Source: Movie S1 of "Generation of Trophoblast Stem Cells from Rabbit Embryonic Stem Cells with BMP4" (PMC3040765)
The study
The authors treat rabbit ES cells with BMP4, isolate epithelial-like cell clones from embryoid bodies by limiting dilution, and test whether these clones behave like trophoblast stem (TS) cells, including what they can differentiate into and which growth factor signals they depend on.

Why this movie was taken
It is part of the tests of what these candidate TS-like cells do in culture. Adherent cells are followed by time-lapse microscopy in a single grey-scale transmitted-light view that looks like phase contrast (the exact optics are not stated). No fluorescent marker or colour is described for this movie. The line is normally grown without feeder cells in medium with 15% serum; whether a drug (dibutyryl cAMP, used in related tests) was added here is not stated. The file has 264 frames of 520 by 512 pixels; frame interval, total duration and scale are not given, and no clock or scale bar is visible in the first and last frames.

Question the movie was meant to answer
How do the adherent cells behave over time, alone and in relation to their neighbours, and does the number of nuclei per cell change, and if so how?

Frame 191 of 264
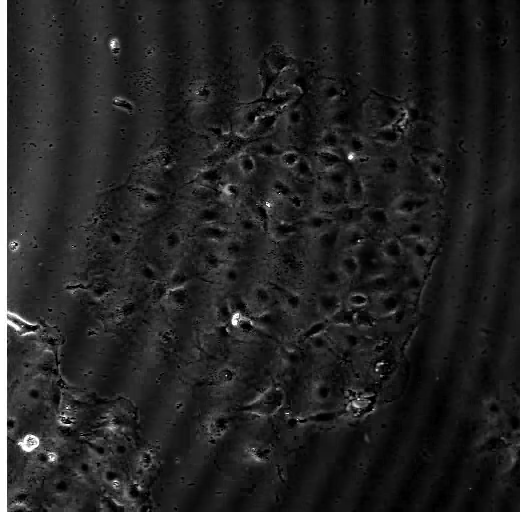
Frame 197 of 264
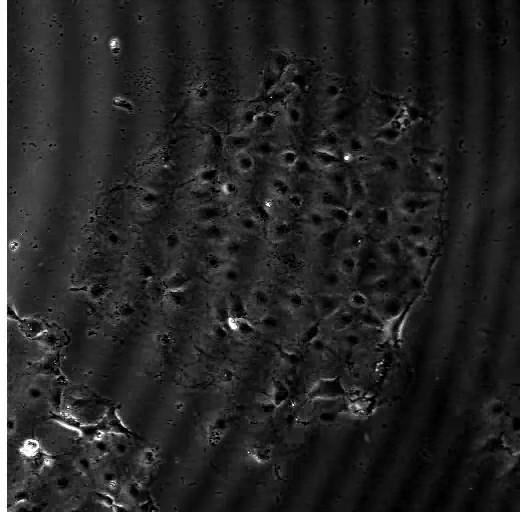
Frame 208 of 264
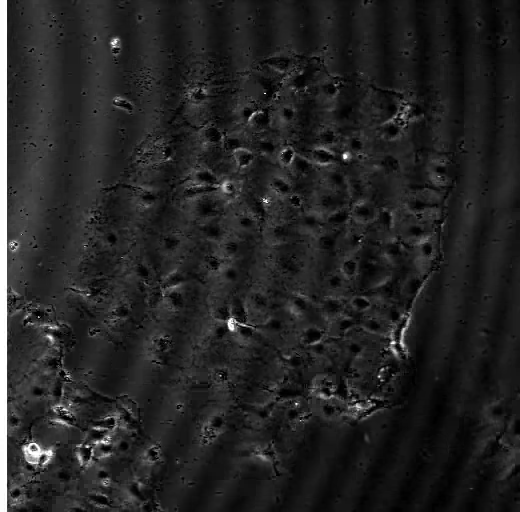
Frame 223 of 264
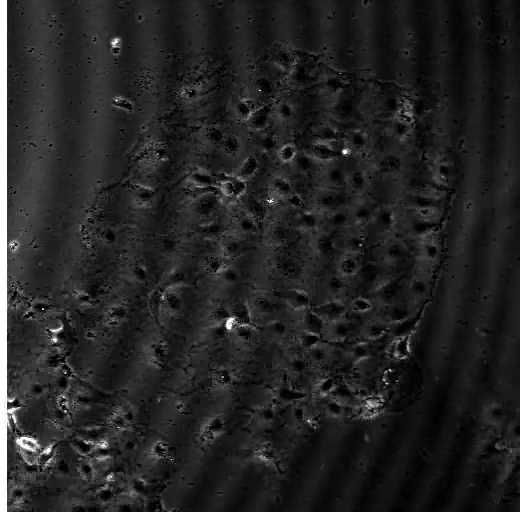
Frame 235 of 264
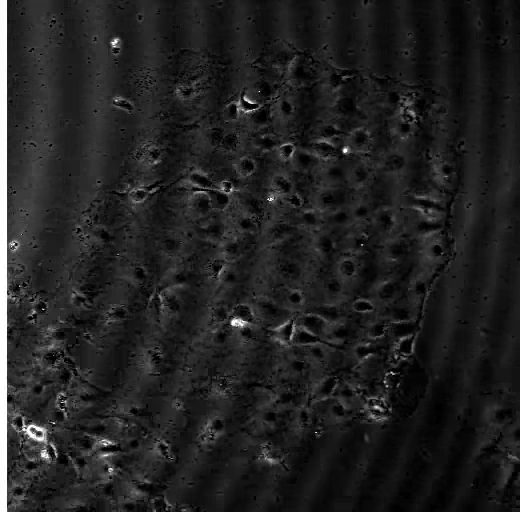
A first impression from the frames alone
A flat cell divides its nucleus, then the two nuclei come back together and end in one granular patch. Seen, as recorded in the stepwise notes: the nuclear outline fades at 183, patchy dark material lies in still-spread cytoplasm at 186-191, and two nuclei face each other across a bright line at 195. A bright spot sits between them until about 219. They then approach, touch at about 240-247 and cannot be resolved by 264. Most other sister nuclei here move apart. Established: late furrow regression or failed abscission gives binucleate cells, and trophoblast lineages can become polyploid. Inference: this may be a mitotic route to multinucleation in these cells that needs no fusion between neighbours. The final single patch could be two apposed nuclei, overlapping sister cells or, less likely, one restitution nucleus. The grey-scale image cannot separate these.

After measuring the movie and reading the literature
Sister nuclei part, then return side by side
In one rabbit trophoblast-like cell, the two nuclei made by a division move apart and then, over dozens of images, drift back together into one granular patch, which fits the daughter-cell fusion that the authors already describe in this movie but is not proof of it.

What cannot be tested here comes first: there is no membrane, midbody, lamin or DNA signal, so neither shared cytoplasm nor nuclear merger can be shown. This report concerns one cell in one movie.

That cell does bring two nuclei together, but the first reader dated the division wrongly. The file holds only about 88 distinct images, each written three times. Traced back, the granular patch above the dark spindle at 264 comes from two nuclei born in an ordinary-looking mitosis: one nucleus until 90, a dark plate at 96, two bars at 99, two bright-rimmed daughters at 102. What was read as nuclear breakdown at 183 and new sisters at 195 is the late meeting of these nuclei, about 30 time points after their birth.

Their distance rises to 29 px at 123-126, then falls to 7-9 px by 198-216; a kymograph shows the tracks merging at about 215-220. The one other sister pair that I could follow stays over 37 px apart after frame 120, so 1 of 2 reunited. Among 61 neighbour pairs this one approaches most, 16.6 px against 7.8 for the next, though it was picked because it converged. The bright border between the daughters falls from 42 grey levels at 102 to 1 at 126, and then lies among the weakest 0-6% of similarly spaced pairs.

Several measurements weaken the reading. A fixed dark stripe crosses this spot and lowers the border values. The final patch is about the sum of the two daughters, but other patches are nearly as large. Flattening alone can hide a border. The outline looks single at 255-264, yet a shallow central ridge remains.

The best inference is a binucleate cell with apposed sister nuclei, by fusion of daughters or very late furrow regression; these cannot be separated, so the reader's 'needs no fusion' is not established. Two overlapping complete cells, or one merged nucleus, stay possible.

The source paper already states that daughter cells fuse to form syncytiotrophoblast and cites this movie. Fig. 1C shows apposed nuclei with separate outlines; Fig. 1D shows a giant nucleus resembling the end state. No other figure shows the event. Late furrow regression is known in hepatocyte organoids and sarcoma, and sister-nucleus fusion in giant cancer cells. Only the timing and measurement of one example are added.

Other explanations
1. Two complete, flattened sister cells pushed together or overlapping. For: crowded sheet, no marker, stripe bias. Against: centres 7-9 px apart for many time points with no visible line, where comparable pairs usually show one. About 0.17.
2. The nuclei merge into one nucleus. For: single outline with several dark spots at 255-264, resembling the giant nucleus in Fig. 1D. Against: poor resolution, remaining central ridge, separately outlined apposed nuclei in Fig. 1C. About 0.13.
3. Acytokinetic mitosis at 183 (the reader's version). Excluded for this cell: both nuclei are present from 102, about 27 time points earlier.
4. Codec, repeated-frame, drift or tracking artefact. Unlikely for the approach (smooth over about 30 true time points; seen by tracker and kymograph); it does limit texture reading. About 0.05.

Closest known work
Nearest: PMC3040765 (opened by passages and figures): same movie, states fusion of daughter cells. Left as new: only the timing, tracks and border measurement of one example.
PMC11090133 (opened): human hepatocyte organoids; 5-8% of M phases give a binucleate cell by late furrow regression, shown with membrane and spindle markers. Same outcome; different cells.
PMC2669054 (opened): myxofibrosarcoma lines; constriction stops and reverses, giving two nuclei in one cytoplasm; only one cell seemed to fuse. Tumour cells.
PMC9957731 (opened): giant cancer cells; two daughter nuclei fail to form two cells and fuse into one polyploid nucleus. Closest to the nuclear-merger reading, shown with markers.
PMC5412395 (opened): v-Src furrow regression gives binucleate cells.
PMC6769582 (search abstract only): sheep binucleate trophoblast and syncytial plaques.

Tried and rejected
Darkness-area segmentation was contaminated by the fixed stripe at x about 285; redone with a temporal background, which may subtract part of a stationary nucleus and did not make the patch stand out in size. Other candidate cells for the description: none fitted. A second close pair near (280,188) becomes side by side, but its origin was not traced and bright debris lies beside it. A search for more clean mitoses gave no further unambiguous sister pair, so the sister control is one pair. My earlier eye estimate that a bright strip persists weakly to 150 was not borne out between the nuclei by a check and is withdrawn.

